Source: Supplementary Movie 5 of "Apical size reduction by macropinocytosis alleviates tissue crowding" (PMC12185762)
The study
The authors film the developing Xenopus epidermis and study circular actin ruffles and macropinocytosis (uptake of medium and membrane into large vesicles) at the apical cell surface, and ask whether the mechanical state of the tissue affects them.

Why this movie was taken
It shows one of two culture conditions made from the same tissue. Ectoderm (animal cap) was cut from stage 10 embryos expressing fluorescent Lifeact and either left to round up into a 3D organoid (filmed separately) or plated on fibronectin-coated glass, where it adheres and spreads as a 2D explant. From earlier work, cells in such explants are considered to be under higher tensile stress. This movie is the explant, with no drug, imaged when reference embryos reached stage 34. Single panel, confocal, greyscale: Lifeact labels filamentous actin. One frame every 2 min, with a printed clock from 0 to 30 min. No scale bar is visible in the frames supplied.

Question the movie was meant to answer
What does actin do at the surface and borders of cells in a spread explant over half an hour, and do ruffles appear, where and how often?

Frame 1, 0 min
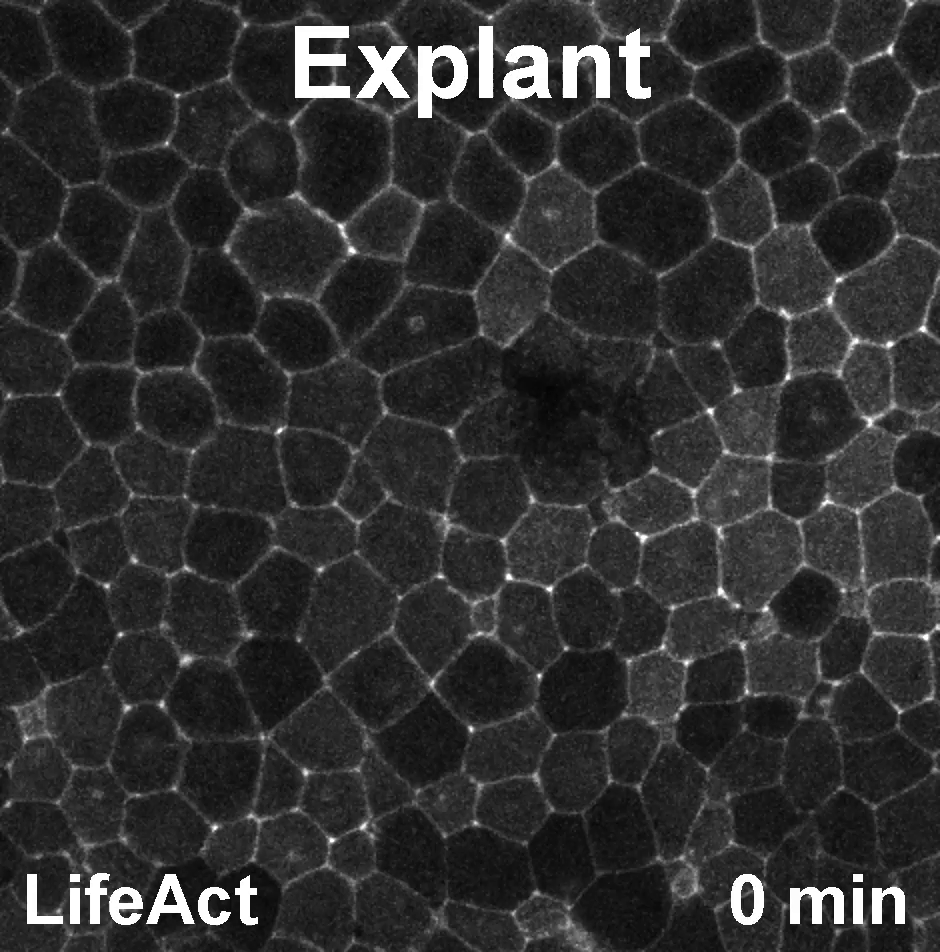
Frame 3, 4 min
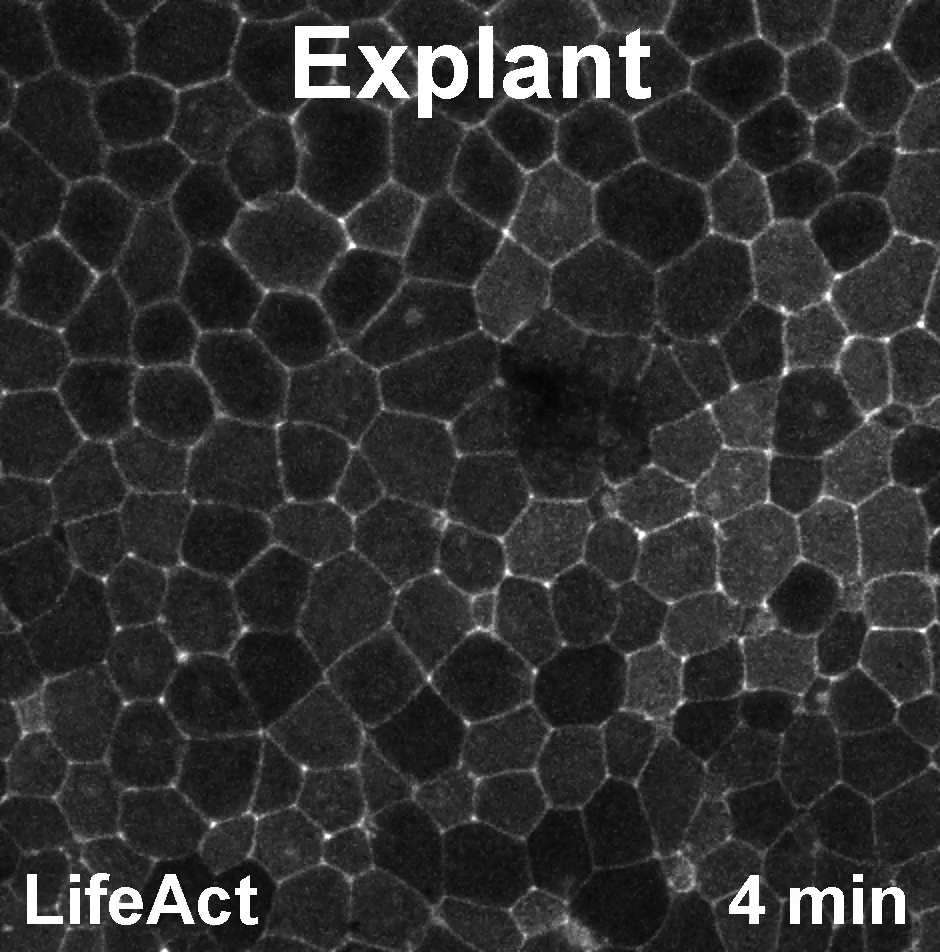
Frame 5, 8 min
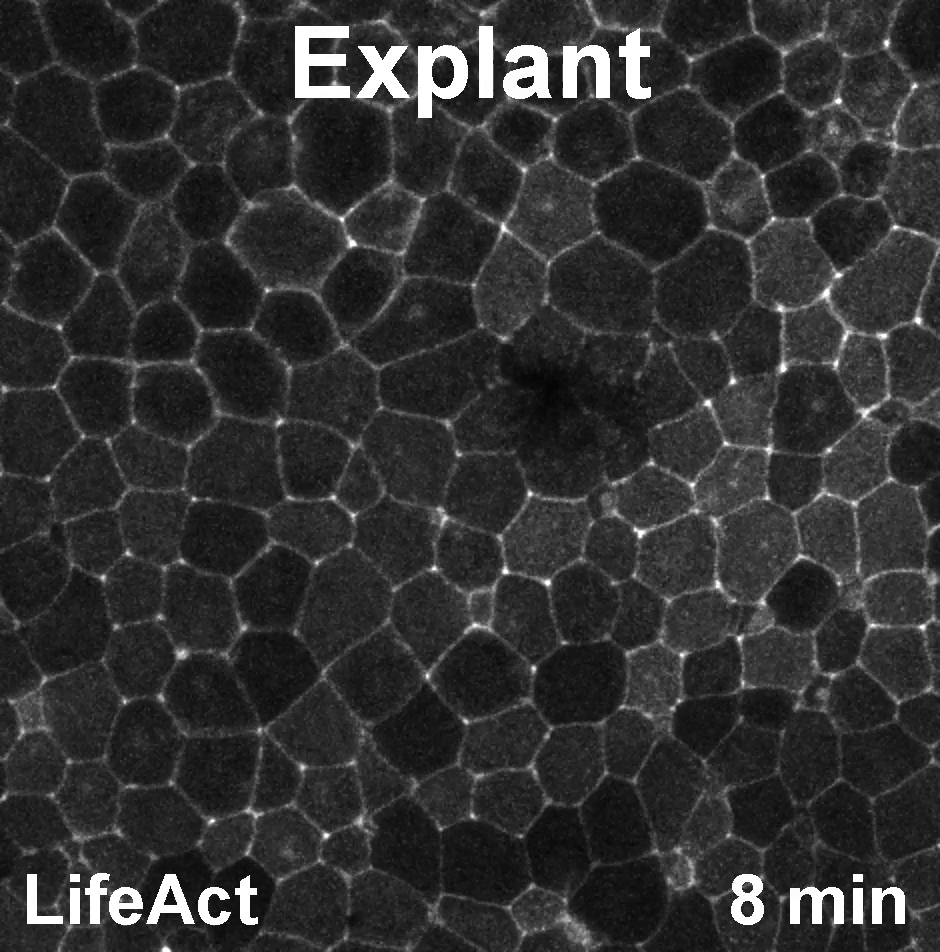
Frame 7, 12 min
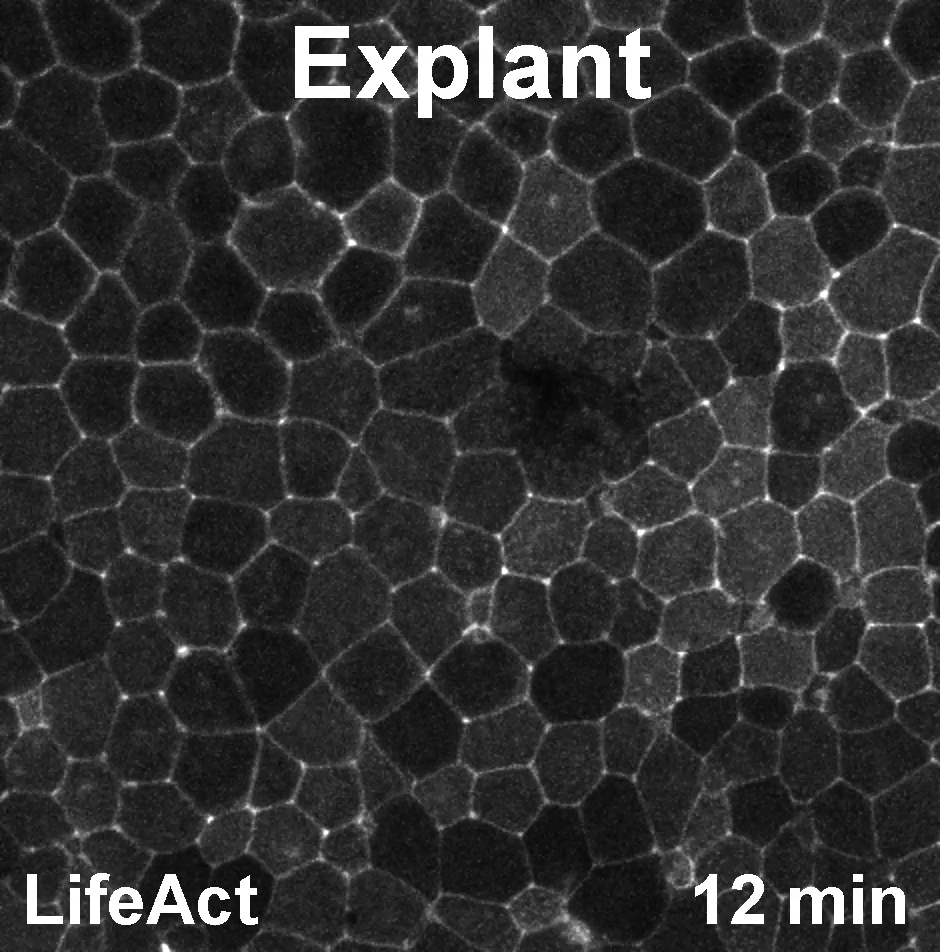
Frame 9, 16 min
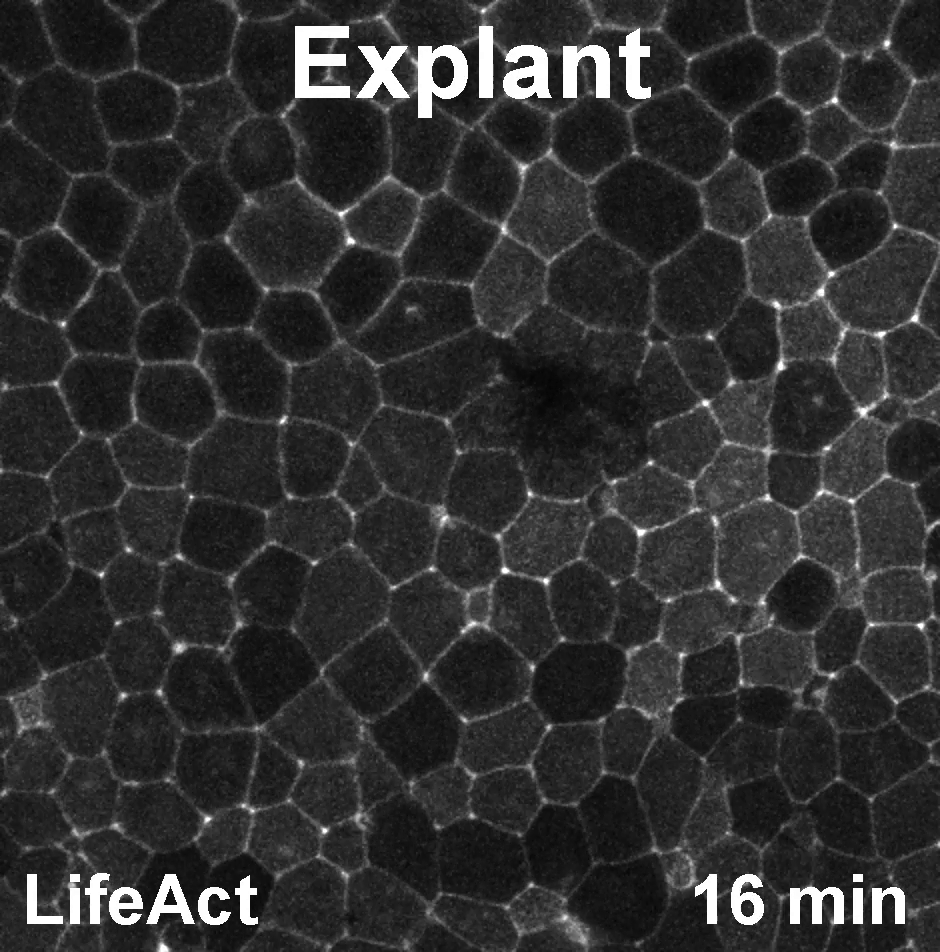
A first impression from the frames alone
Neighbouring cells share one brief apical actin pulse with weak contraction but no ruffle. Seen and measured in the notes: apical Lifeact is quiet at 6 min, rises in 14 of 34 measurable upper-edge cells by 8 min (1 of 98 elsewhere), and is mostly back to baseline by 12 min. Responders lose about 5% of apical area (median), their borders also brighten, and most areas are recovering by 12 min. Known from other work: wounds and extracellular ATP can trigger calcium-linked actin and contraction responses in Xenopus epithelium. Inference: a spontaneous or off-field signal made an otherwise quiet sheet respond as a group. The background does not predict this. It suggests that extra contractile cortical actin is not enough to raise a circular ruffle here.

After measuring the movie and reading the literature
Neighbouring skin cells share one brief actin pulse
Once in 30 minutes, 13 of 28 measurable cells at one side of a spread sheet of frog embryo skin (against 1 of 87 elsewhere) brightened for actin together, shrank by about 5% and largely recovered within about four to six minutes without a visible ruffle, resembling this tissue's known reaction to wounds or ATP, although the cause was not imaged.

In this spread explant surface actin is quiet for half an hour, with one exception. Between the 6 and 8 min frames, cells along the top of the field brighten together over the apical surface and at the borders. I segmented and tracked the cells afresh. In the strictly tracked set 13 of 28 upper cells respond against 1 of 87 elsewhere; responders lose 5.5-6.7% of apical area and are nearly back at 12-14 min. Brighter cells shrink more (rho -0.66). No other frame shows such a group. The first reader's numbers hold, for one event in one explant.

Three tests the explanation needs cannot be run: a z-stack or membrane marker against focus, a reporter for calcium, ATP, Rho or myosin, and a second explant movie. What one channel can say argues against focus: border profiles stay sharp, interiors and borders rise together, quiet cells sit among bright ones, and the lower field is flat. Intensity times area rises about 8%, so squeezing alone is unlikely. Against a tidy picture, 15 of 28 upper cells stayed below threshold, one bright cell did not shrink, responders' area also wanders to 0.965 later, and no front or source could be fitted. No clear ruffle forms; the same crude count finds many in the organoid.

The best reading, inferred, is a transient collective apical contraction set off from beyond the top or upper-right edge. Fig. 2e shows this explant with extra tissue on those sides at a quiet time; small speckled cells and a crack-like patch there are candidate sources only. A mechanical relay or accidental disturbance remains possible.

I found no mention of it in the source paper, whose 'wave' is compression-induced macropinocytosis. The behaviour is not new in kind. Wounded Xenopus gastrulae send a fast, undamped wave of apical, then junctional, F-actin with calcium (PMC10918254); lysate or ATP makes unwounded ectoderm contract transiently through P2Y2 (PMC12516192). What is left is a late, adherent explant, no applied stimulus or visible wound, and a response that fades within the field.

The first reader's last inference, that extra contractile cortical actin is not enough to raise a ruffle, goes too far: ruffles are rare in explants anyway (Fig. 2f), the contraction was weak and myosin was unseen. Fast calcium and F-actin imaging over a wider field, with apyrase or P2Y2 loss, would settle the cause.

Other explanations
1) Focus shift or tilt of the upper edge: AGAINST, border profile stays sharp and interior and border rise together, sharpness steady (upper right 0.114-0.120), areas change per cell, quiet cells sit among responders. The decisive test (z-stack or membrane marker) cannot be run; about 5%. 2) Illumination, scan-line or display change: AGAINST, neighbouring cells in the same rows differ, area changes, lower field flat, saturation 0.05%; about 1%. 3) Passive concentration of probe by squeezing alone: AGAINST, intensity x area up 8%, though in brightness-selected cells, and cell 29 brightened without shrinking; about 6%. 4) Mechanical relay (off-field pull) rather than a chemical/calcium signal: FOR, upper-right tissue shifted about 1-2.5 px relative to the lower field at frames 5-6, which may equally be a result; about 20%. 5) Stage knock or light damage: not excluded; the whole field had the same scan, so a light effect should not favour one side; about 7%, overlapping the main account. 6) Coincident independent cell pulses: AGAINST, 13 of 28 v 1 of 87; about 1%.

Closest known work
NEAREST, PMC10918254 (opened): wounding Xenopus gastrula ectoderm triggers a multicellular wave of apical then junctional F-actin, with calcium. Same: tissue, shared apical rise in neighbours, junctional rise, return of apical actin. Differs: deliberate wound, gastrula embryo, 12-27 um/s, about 30 s apical rise, undamped. PMC12516192 (opened): lysate, ATP and other nucleotides cause transient contraction through P2Y2, also in non-wounded embryos; F-actin measured in animal caps on fibronectin; cites Joshi 2010, Kim 2014 and Arnold 2019 (not opened) for apical F-actin remodelling and ATP-triggered actin bursts. Same: transient collective contraction with apical F-actin; differs: stimulus applied, early stages. PMC11942550 and PMC12274442 (abstracts only): calcium bursts in multiciliated cells or their progenitors. Source PMC12185762 (opened): compression wave with ruffles. LEFT AS NEW: one example without an applied stimulus, in an adherent explant at stage-34 equivalent, fading within the field, without clear ruffles.

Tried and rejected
Point-source fit ran to the search boundary, so only 'from the top side' is supported. Frame 6 minus frame 5 brightening did not order with x (rho -0.17, p=0.44) or y (0.03, p=0.90): no travelling front is shown. Displacement maps hint at upper-right movement but are too noisy for strain. Tile tests in organoid, dextran and compression movies are too noisy to count as absence. Over-segmented cells with area jumps were excluded. Figure 2e could not be loaded for numerical registration, so its match is by eye.

